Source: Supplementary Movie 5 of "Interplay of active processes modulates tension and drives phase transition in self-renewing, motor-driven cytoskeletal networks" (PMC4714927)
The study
The authors use computer simulations of networks of actin filaments, crosslinking proteins and myosin motors to ask how actin turnover, crosslinker unbinding and motor activity together set network tension and shape. They also disturb actin polymerization with drugs in living cells.

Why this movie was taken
It is the drug-removal part of the live-cell experiments. MDA-MB-231 human breast cancer cells expressing LifeAct, a fluorescent label for actin filaments (grey, brighter where there is more filamentous actin), were grown on glass. They were kept for about 1 h in 2.5 µM cytochalasin D, which caps the barbed ends of actin filaments, then washed three times with growth medium and imaged immediately. Spinning disk confocal, 63× objective; z-stacks every 10 s with 2.5 µm steps. Measurements used maximum projections; the movie is probably one too, but this is not stated. Playback is 100× real time; no clock or scale bar is visible in the two frames supplied. Pixel size 0.179 µm, so the field is about 92 µm wide if uncropped.

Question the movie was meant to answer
Does the distribution of filamentous actin in the cells change after the drug is washed out, and if so, how and over what time?

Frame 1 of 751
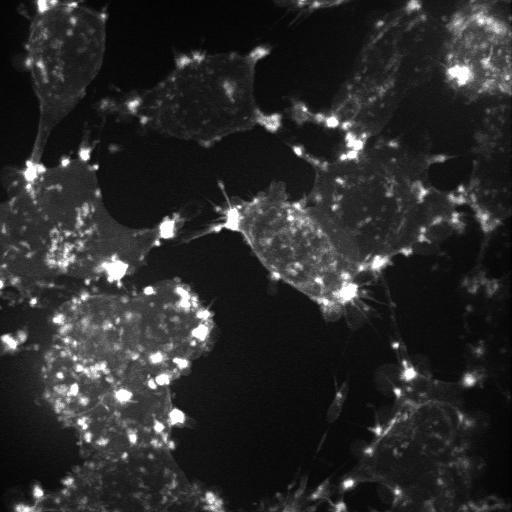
These breast cancer cells normally keep a thin actomyosin cortex under the membrane, with stress fibres and protrusive actin at their edges. Filaments there grow mainly at their barbed ends and disassemble elsewhere, while crosslinkers connect them and myosin II pulls. This turnover is thought to replace what the motors drag together, letting the network hold tension without collapsing. Cytochalasin D blocks barbed-end growth, and its removal now tests whether renewed polymerization can redistribute the actin.

At this first time point the cells still carry the drugged architecture. LifeAct shows filamentous actin concentrated in dense foci, the largest a few micrometres across, at cell margins, tapered tips and contacts between cells. Between them most cells have only a dim, fairly even signal, probably cytoplasmic probe plus sparse filaments, with a faint rim of cortex and few long bundles. The likeliest origin is myosin contracting a network that could not be replenished, although myosin is not labelled and the pre-drug state is not shown.

The cells have drawn-in, concave edges and thin tethers, suggesting retraction around remaining attachments. Fine spikes and faint rounded lobes beside some foci could be retraction fibres and blebs, or the first regrowth; one frame cannot decide.

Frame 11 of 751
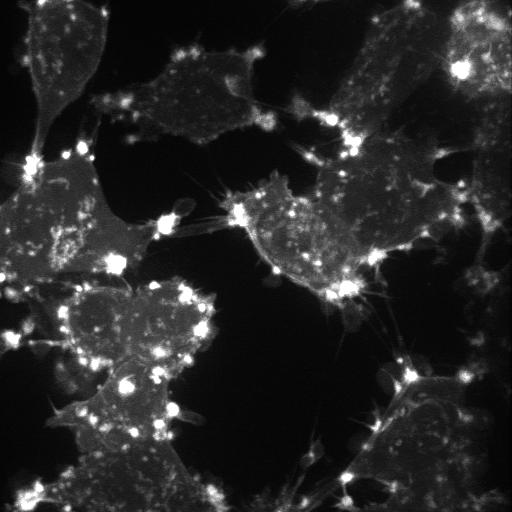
The cells are starting to become active at their edges, but most of their filamentous actin is still locked in the large foci, which persist in place. If each frame is one stack, only about 100 s have passed. Beside some foci, smooth, faintly labelled lobes swell out; they look like blebs, which form where pressure pushes membrane off a weak cortex. Fine spikes have multiplied on the central cell, and its lower margin and that of the cell below it now carry more continuous actin lines between foci. Renewed barbed-end growth as cytochalasin leaves could explain this, but so could a changed focal level.

That caution matters most in the rounded cluster, where many foci over the cell bodies fade while flat edges and a pointed protrusion sharpen. This probably reflects a focus shift at least partly, so I would not call it focus disassembly.

A swelling on a thin tether retracts roughly 9 µm toward its base, suggesting that the far attachment released and tension drew it in.

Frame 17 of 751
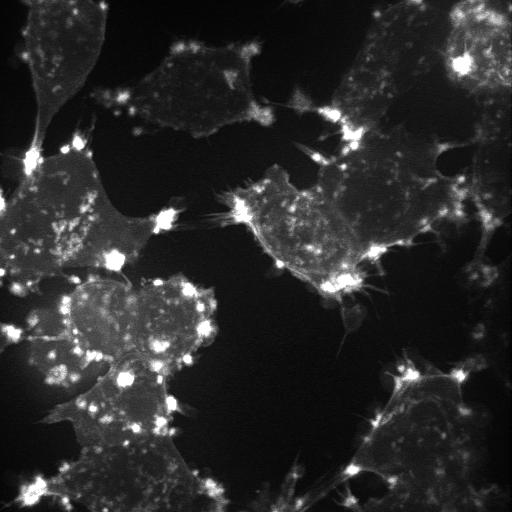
Over about another minute the cells still hold their filamentous actin mainly in persistent foci, so washout has not yet dispersed the dense aggregates. New activity is confined to their surroundings: the central cell bears more distinct spikes radiating from its lower focus, and its lower-left margin shows clearer parallel actin lines. Free barbed ends elongating as cytochalasin leaves could build these, but myosin pulling existing filaments into line along a taut edge would look similar.

The thin tether linking the central cell to the cell below it disappears, probably by rupture or release, though it could have left the imaged depth. Several bleb-like lobes also fade, which would fit a cortex reassembling beneath the membrane.

Beside the rounded cluster, a patchy cell brightens almost at once, within a single frame step. That is too abrupt and widespread for local actin assembly and strengthens the case for a focus shift, so the fading lobes deserve the same caution.

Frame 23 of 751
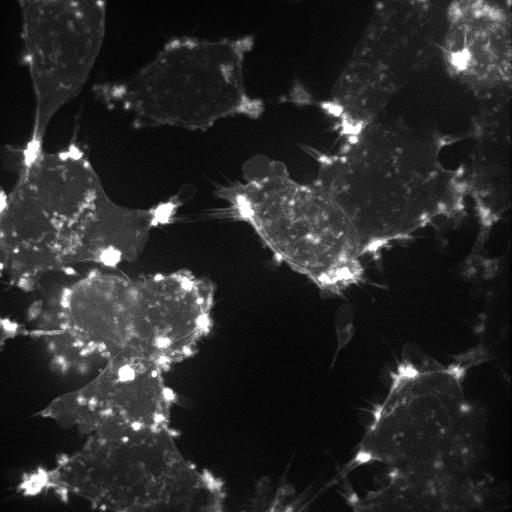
The cortex is still locally weak about a minute later, while tension keeps pulling on the cells' remaining attachments. On the central cell, a small bump beside the left focus swells into two smooth lobes, the larger about 5 µm across. Their round outline and weak LifeAct signal suggest blebs, which pressure inflates where membrane has little actin behind it. The fading lobes noted earlier therefore do not mean the cortex is restored everywhere. Below the same cell, a faint lobe on a thin thread separates from the margin and moves off toward the bottom of the gap, probably drawn by that thread.

The isolated upper cell loses its visible link to its neighbour, and the focus at that corner draws inward by roughly 2 µm. A corner focus of the lower-right cell also creeps about 2 µm toward its body while its fibres stay attached. The foci thus seem to move as compact units with the contracting edge rather than dissolving.

Fine curved actin lines now join foci along the right of the rounded cluster, possibly early regrowth. Its pointed protrusion alternately sharpens and blurs, so its earlier sharpening was probably focal.

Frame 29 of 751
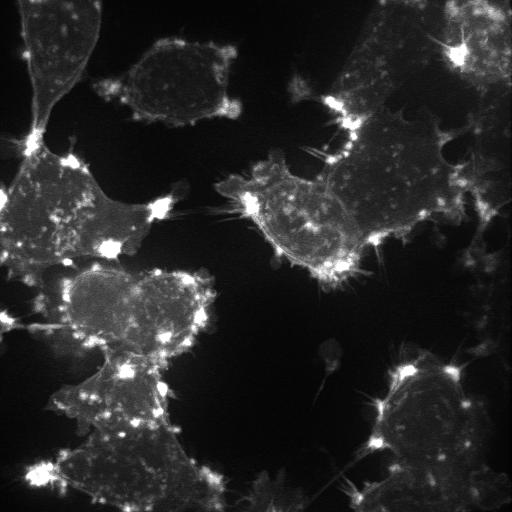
Contractile tension still outpaces repair of the cells' attachments, but the central cell now gives a better sign of cortical recovery. Its paired blebs shrink into a smaller, patchy, more strongly LifeAct-labelled fringe. This fits actin polymerizing under the bleb membrane and myosin pulling it back, as in other blebbing cells. A blunt new lobe pushes out beside its left focus within about 20 s, so the cortex remains locally weak.

The isolated upper cell rounds up, its right-hand foci moving in about 3 µm as compact units. The lower-right cell loses several strands of its long fibre bundle while its corner focus recoils by a similar distance, suggesting that some attachments failed. The lobe that came away from the central cell rounds and travels about 6 µm with its thread leading, so tension in the thread probably draws it along.

The pointed protrusion below the rounded cluster now shortens and blunts, so it is not only going out of focus. The largest foci persist; ruffled outlines on the large right-hand cell come and go with focal level and are not evidence of regrowth.

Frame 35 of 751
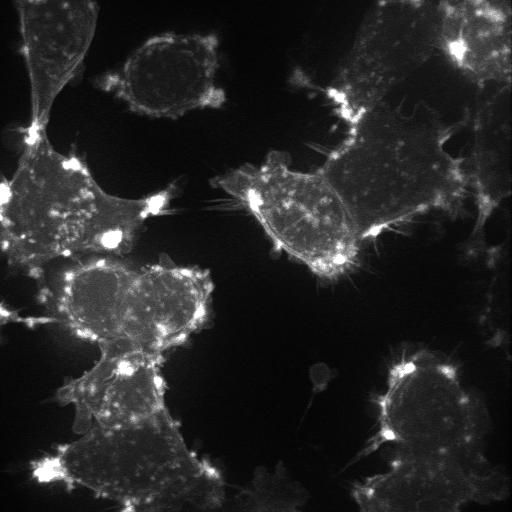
The cells keep contracting and losing attachments over this next minute, while thin actin bundles link the foci at more edges. The isolated upper cell narrows by about 3 µm as its right-hand foci move in, and a more continuous LifeAct rim with fine concentric lines surrounds it. This would fit a cortex rebuilding as cytochalasin leaves, although rounding also crowds existing filaments into arcs.

The lower-right cell loses most of its remaining long fibre bundle, and its corner focus recoils roughly 2 µm, leaving curved lines along the adjacent edge. On the large cell beside the central one, a beaded margin becomes a straighter bundle leading to a focus, probably filaments aligned by tension, newly grown or not.

Blebs still form, including a new lobe atop the rounded cluster. Many small foci below it dim, but not the largest; focal change remains possible, so dispersal is unproven. The free swelling moves another 4 µm or so along the line of its thread, which points ahead toward the bottom cell, as expected if it is being drawn in that direction.

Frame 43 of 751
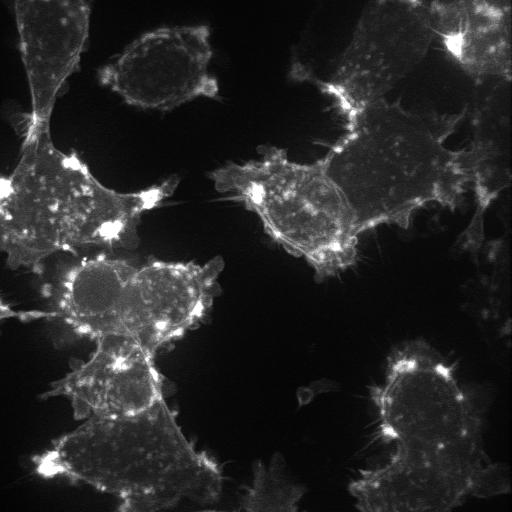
Some cells now begin to remodel their foci, the best sign so far that filaments are being redistributed. On the large cell beside the central one, the bright corner focus fades over about 80 s while the edge becomes a more continuous actin line with small, flat, veil-like protrusions. Nearby foci stay bright, so a focus shift alone explains this poorly. Renewed barbed-end growth as cytochalasin leaves probably drives the veils, but whether the focus dissolved or spread along the edge is unclear.

At the neck of the upper-left cell, a compact focus loosens into radiating strands, and the upper-right focus gains longer spikes. Both would fit bundles growing out of aggregates, although myosin could also reorganize them.

The cortex remains weak elsewhere: the rounded cluster pushes out a lobe of about 5 µm, which persists, and scalloped blebs line the central cell. Actin cables become clearer through the cluster's neck, probably under tension. The drifting swelling keeps moving toward the bottom cell; a short thread still extends from it on that side while its other end folds outward, so it is probably still tethered there.

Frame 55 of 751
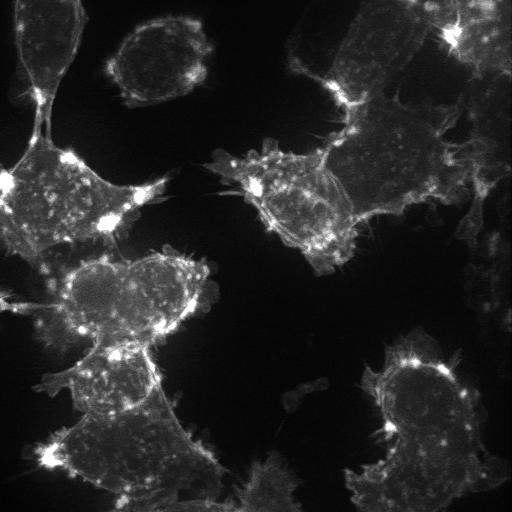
Several cells now draw filamentous actin out of compact foci into bundles and rims, extending the remodelling seen earlier. At the upper-left cell's neck, the focus separates into two spots joined by thin strands over about 80 s, and a gap opens between the actin-lined sides. Because the neck also thins, tension stretching the network is as plausible as new growth. At this cell's right tip, a blunt lobe and round focus become a tapered, streaked bundle.

In the isolated upper cell, the right-hand foci draw up against a rounder outline while staying bright and compact, so contraction changes its shape before these foci disperse. The lower-right cell spreads a streaked, fan-like veil beyond its foci, which flatten into an arc. That outward advance is better evidence for renewed barbed-end polymerization than alignment alone.

Recovery is uneven: large foci persist in the upper-left cell, and new bleb-like lobes appear on the central cell. A fine thread links the drifting fragment to the tip of the bottom cell through most of this interval, so tension in it could be drawing the fragment in.

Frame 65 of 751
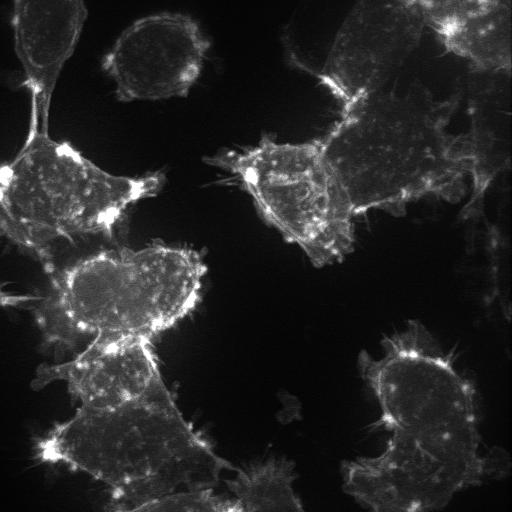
The cells are now rebuilding cortex under individual blebs, the clearest sign yet that they can assemble actin locally after washout. On the central cell's lower-left edge, a smooth, faint bleb appears within about 20 s, gains a LifeAct rim over the next 30 s, then shrinks to a small bright remnant by about 100 s. Two blebs on the rounded cluster's right margin follow the same sequence. In other blebbing cells, actin assembles under the bare membrane and myosin pulls it back, so filament growth at usable barbed ends is probably involved here. New blebs show that the cortex still fails in places.

In the upper-left cell's neck, the strand between the two spots becomes a continuous, brighter bundle, with tension or growth both possible. Its right tip, however, reverts from a streaked taper to a blunt, lobed end, so that remodelling was not lasting.

The largest foci mostly persist. The upper-right one blurs and dims, but a focus shift could explain this.

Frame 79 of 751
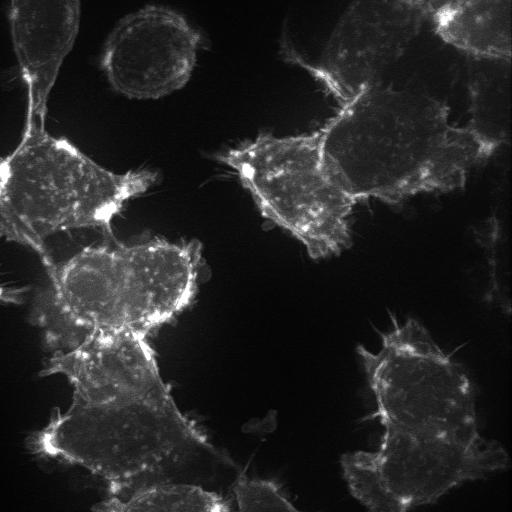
The cells now spread actin from isolated foci into continuous structures at several edges, though unevenly. Along the contact between the central cell and its large neighbour, a beaded row becomes a nearly unbroken cable within about 70 s and persists. Renewed filament growth could bridge the foci, and myosin tension could align and straighten the result. The isolated upper cell loses its projecting right-hand foci and gains a smoother rim with concentric lines, consistent with their filaments rejoining the cortex, although rounding or focal change may contribute.

The upper-left cell's right tip opens again into a streaked, veil-like fan while its focus loosens into strands; the neighbouring focus stays compact. The lower-right cell extends longer spikes and a broader veil on its right, so protrusion is resuming, probably at uncapped barbed ends.

A faint bleb on the rounded cluster shows that the cortex still fails locally. The upper-right focus is bright again, so its earlier dimming was not lasting dispersal.

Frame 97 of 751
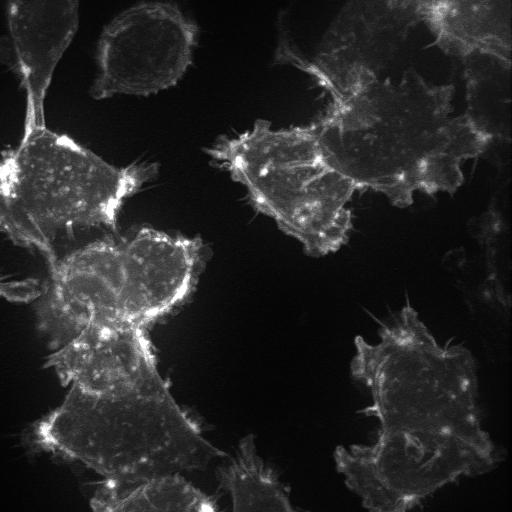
Several cells now convert aggregated actin into spreading protrusions, stronger evidence for renewed polymerization than the earlier alignment. Over about three minutes, the contact cable I described as persisting loses its bright upper stretch, and a fan-like veil takes its place. The large neighbour also extends broad, toothed lobes along its free edges. In other recovering cells, Arp2/3 branching drives such sheets; here that is a guess.

The central cell's left focus shrinks to a smaller spot, while straight bundles or ridges appear across its body. The upper-right focus frays gradually into a diffuse, streaked patch, which suggests real loosening, with some focal contribution possible. The lower-right cell gains veils and short curved ridges, perhaps dorsal ruffles. Dense foci nevertheless persist in the upper-left cell.

Blebs atop the rounded cluster acquire LifeAct rims, then shrink into a beaded edge, repeating local cortical repair.

The drifting fragment closes on the bottom cell as the thread between them shortens, then disappears where a spiky fan emerges. The cell probably reeled it in, although it could also have left the imaged depth at the end.

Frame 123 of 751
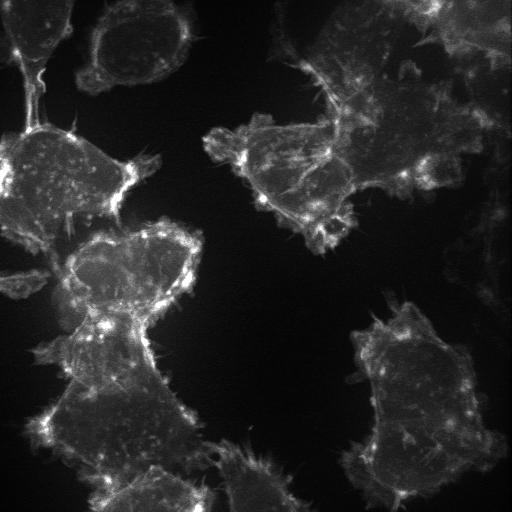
The upper-left cell now loses filamentous actin from its dense foci, which until now had mostly persisted. Over about four minutes its bar-shaped upper focus shrinks to a small spot, and the focus at its right tip thins into a line along the edge, although the dense focus at its left margin stays bright. The gradual change, with nearby edges still sharp, favours real remodelling over a focus shift. Filament turnover probably disperses or redistributes this actin as barbed ends become usable, but LifeAct cannot show where the filaments go.

The rounded cluster gains a broader, more continuous cortical rim with short protrusions; a large bleb vanishes within about 50 s, leaving a fringed edge. The bottom cell's spiky fan widens into a protrusive front. At the central cell's upper contact the veil dims for a couple of minutes, then streaks reappear in the same place beside a continuous actin line, so this contact carries both a cable and a veil or folds. More bundles appear across this cell's body, though their late brightening may be partly focal. The isolated upper cell still pushes out a bleb-like lobe, this one rimmed with actin.

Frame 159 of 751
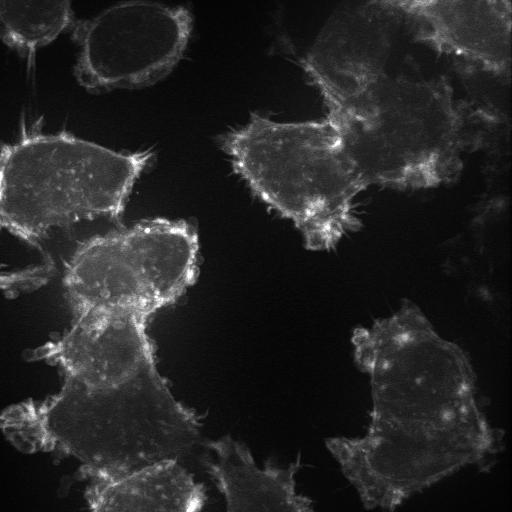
Over these six minutes the cells shift filamentous actin toward continuous cortical rims, but contractility still tears links and drives blebbing. In the upper-left cell, the thick bar at the right edge thins gradually into a line while a LifeAct rim comes to outline most of the cell. Filament turnover with renewed barbed-end growth probably underlies this, although some filaments may simply move along the edge.

The neck to the cell above splits into fine strands that then fade, and that cell withdraws and rounds up. Tension probably stretched and partly detached the link. The isolated upper cell absorbs its large lobe into a smooth oval cortex fringed by smaller blebs.

The central cell's left lobe draws back into a spiky edge. The bundles across its body fade, so they were not lasting stress fibres, or were surface ridges.

At the left corner below the rounded cluster, a focus gives way to a cluster of actin-rimmed blebs about 8 µm wide, so cortical repair and failure still coexist. Body foci persist in the lower-right cell.

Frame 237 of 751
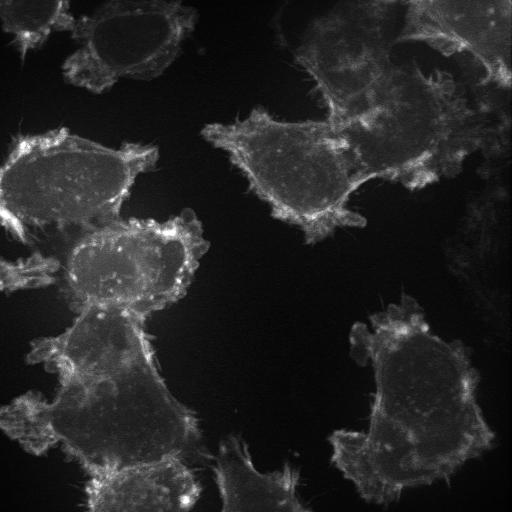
Over about 13 minutes the cells move filamentous actin from compact foci into continuous rims and ruffled protrusions, and this now reaches cells that had lagged. The lower-right cell, whose body foci I had called persistent, gradually loses most of them while toothed, spiky lobes grow at its top and corners. Sharp edges nearby argue against a focus shift alone, though foci on the upper surface could have left the imaged depth.

The central cell's spiky lower focus gives way to a nearly unbroken actin line fronted by flat lobes, and its left end advances roughly 2 µm. The upper-left cell builds a broad, bright fringe outside its rim, and the isolated upper cell pushes out a ruffled lobe. Sustained outward growth like this probably needs usable barbed ends, perhaps with Arp2/3 branching.

Recovery remains incomplete: the rounded cluster keeps blebbing along its right margin, and a focus persists at the central cell's upper contact. Folds over the neck below the cluster appear and vanish, but fine ridges on the large neighbour and the lower-right cell sharpen and fade at the same time. A shared change of imaged depth therefore probably contributes, and the folds may not have been transient.

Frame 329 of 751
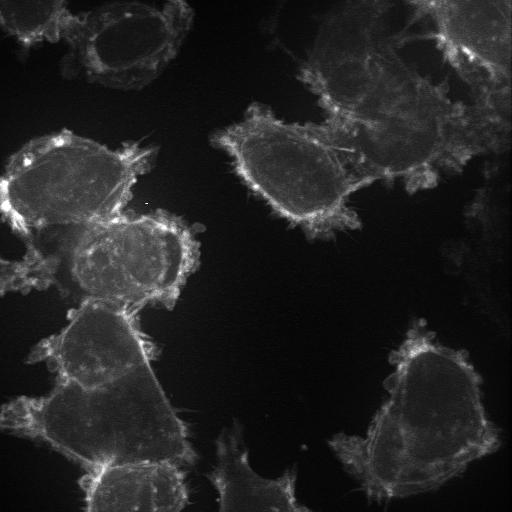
Over about 15 minutes the cells consolidate filamentous actin into continuous cortical rims and taut edges, but they do not keep spreading. The central cell becomes a smoother oval with a nearly unbroken LifeAct rim, and its bright contact focus gives way to fine lines. Radiating ridges flare over the contact in the pair below the rounded cluster for a few minutes, in step with ridges on the large and lower-right cells. A shared depth change probably exposes upper-surface folds in all of them. When they fade, the edge below the cluster is a straight cable and the curved line between the two cell bodies, visible before, stands out again, probably actin at a cell contact. Renewed filament turnover probably supplies these networks and myosin tightens them.

Much of the protrusive actin I called sustained proves temporary. The lower-right cell's broad top lobe narrows to a blebbing tip about 4 µm lower, although its concave left side fills out. The isolated upper cell loses most of its ruffled lobe, mostly late, so focal change could contribute.

Dispersal is also reversible: bright compact foci stand out again in the upper-left cell's margin and persist. The rounded cluster keeps blebbing, so its membrane and cortex still separate locally.

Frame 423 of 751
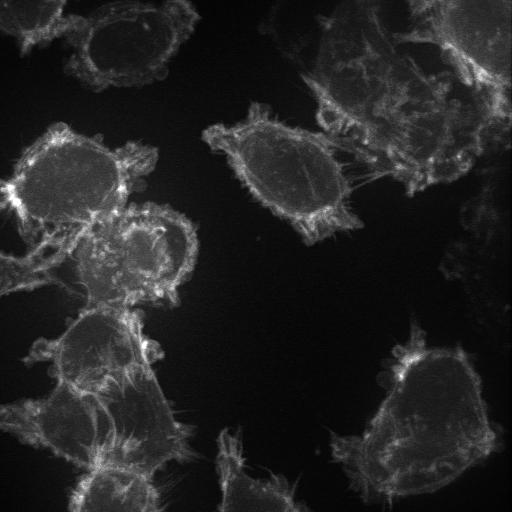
The cells now show more filamentous actin in bundles and surface folds, but part of this comes and goes with the imaged depth. In the pair below the rounded cluster, fine streaks at the contact become curved, radiating ridges across both cell bodies. They come in bouts, clear after about 7 minutes, weak a few minutes later and strong again by 15. Ridges on the large neighbour, across an open gap, sharpen and fade nearly together with them. Separate cells would hardly remodel in step, so a shared focus shift probably causes much of each bout; it may also explain why the right-hand cable I described dims. In the lower cell of the pair the later bout is the stronger, so some real growth is possible. The ridges are probably dorsal ruffles or folds, built by polymerization or gathered by myosin.

The rounded cluster's blebbing right margin becomes a thicker, more even rim, so its cortex probably now holds the membrane better. To its left, a patchy cell edge turns into streaked cables running toward the cluster.

The upper-left cell's upper foci shrink again, so their return did not last; its left corner focus persists. The central cell's link to its large neighbour splits into thin strands, consistent with tension. Blebs remain on the lower-right cell's tip.

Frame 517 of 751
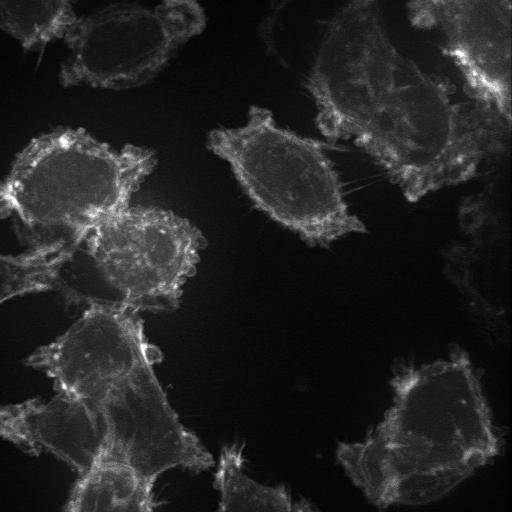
The cells keep their rims while the actin ridges over their bodies dim, though only partly. In the pair below the rounded cluster, the curved ridges at the contact weaken within about 8 minutes and stay fainter, while the right-hand edge regains a continuous LifeAct line. The large neighbour's ridges also weaken somewhat as a smooth, oval body edge emerges. Because ridges in separate cells dim together while a lower edge sharpens, a change of imaged depth is the likeliest main cause; filament turnover and tension could add to it.

The rounded cluster's main cell draws its left side in by about 5 µm, leaving a dim, probably thin region next to its neighbours. Its right margin fills with small blebs again, so the even rim I took for a firmer cortex did not last. Contraction raising pressure could explain both.

The upper-left cell's corner focus shrinks while its rim becomes broad and beaded, fitting redistribution into cortex. The lower-right cell loses its narrow top spike, but folds still cross its base.

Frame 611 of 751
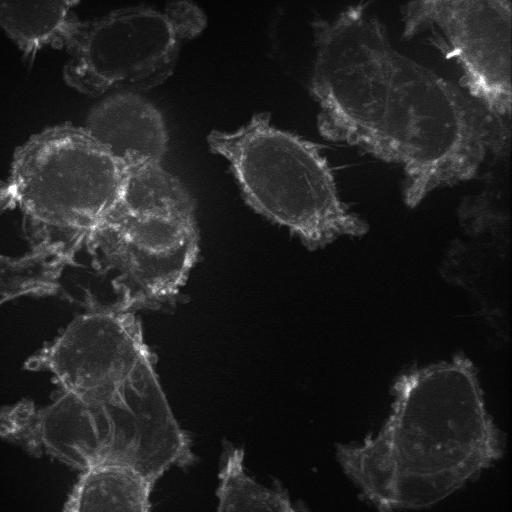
The cells keep rearranging filamentous actin between rims and foci rather than settling into one recovered state. Over about 15 minutes the upper-left cell's top focus spreads into a broad band along its rim, as expected if turnover and sliding return filaments to cortex. Its left corner focus brightens again, however, so the shrinkage I reported there did not last. In the pair below the rounded cluster, the curved ridges fade further and then return along nearly the same lines. Folds that persist on the upper surface and drift through the imaged depth would look like this, so it is not evidence of repeated assembly.

The rounded cluster's main cell reshapes most. Its right margin tightens into a bright crescent with fewer blebs, probably a denser contractile cortex, while curled actin strands appear in its thin left region. A faint dome swells above it, and a smooth body about 14 µm wide gradually emerges beyond. That body could be a giant bleb or a rounded cell moving into the imaged depth.

The lower-right cell loses many of its folds and becomes a smoother oval, although its folds may also have moved partly out of focus.

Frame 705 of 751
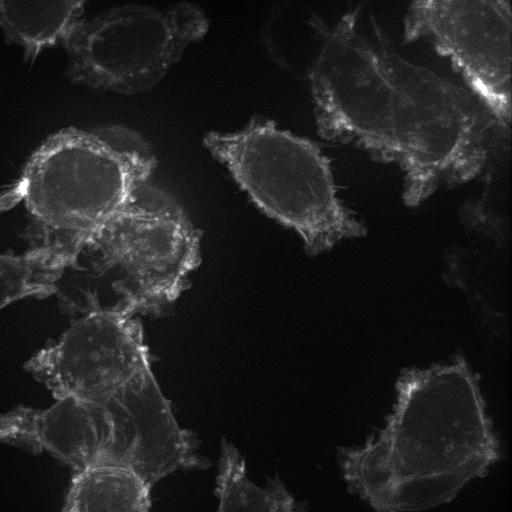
The cells keep their filamentous actin mostly in cortical rims while continuing to contract and remodel locally. Over about 15 minutes the upper-left cell thickens its rim into a dense ring and builds a bright, fringed bulge at its upper right, so turnover there probably favours cortex. Its left focus stays compact and moves in about 2 µm with the edge, suggesting that tension still gathers actin at a remaining attachment.

The smooth body above the rounded cluster first gains a speckled rim, then sinks back to a faint cap. This would fit a giant bleb acquiring cortex and retracting, but it briefly disappears and returns, so focus contributes and a rounded cell remains possible. In the cluster's main cell, a beaded actin line forms across the dome's base as the dome dims, while small blebs return to the right crescent.

The upper-right cell's bar-like focus breaks down step by step: it loses its bar shape within about 90 s, lingers as a smaller spot for some 10 minutes and is gone at the end, leaving bright actin along the edge. This slow loss fits gradual turnover. Ridges on the pair and the large neighbour sharpen together, again suggesting a shared depth change; those on the neighbour then partly fade, while the pair's stay strong.

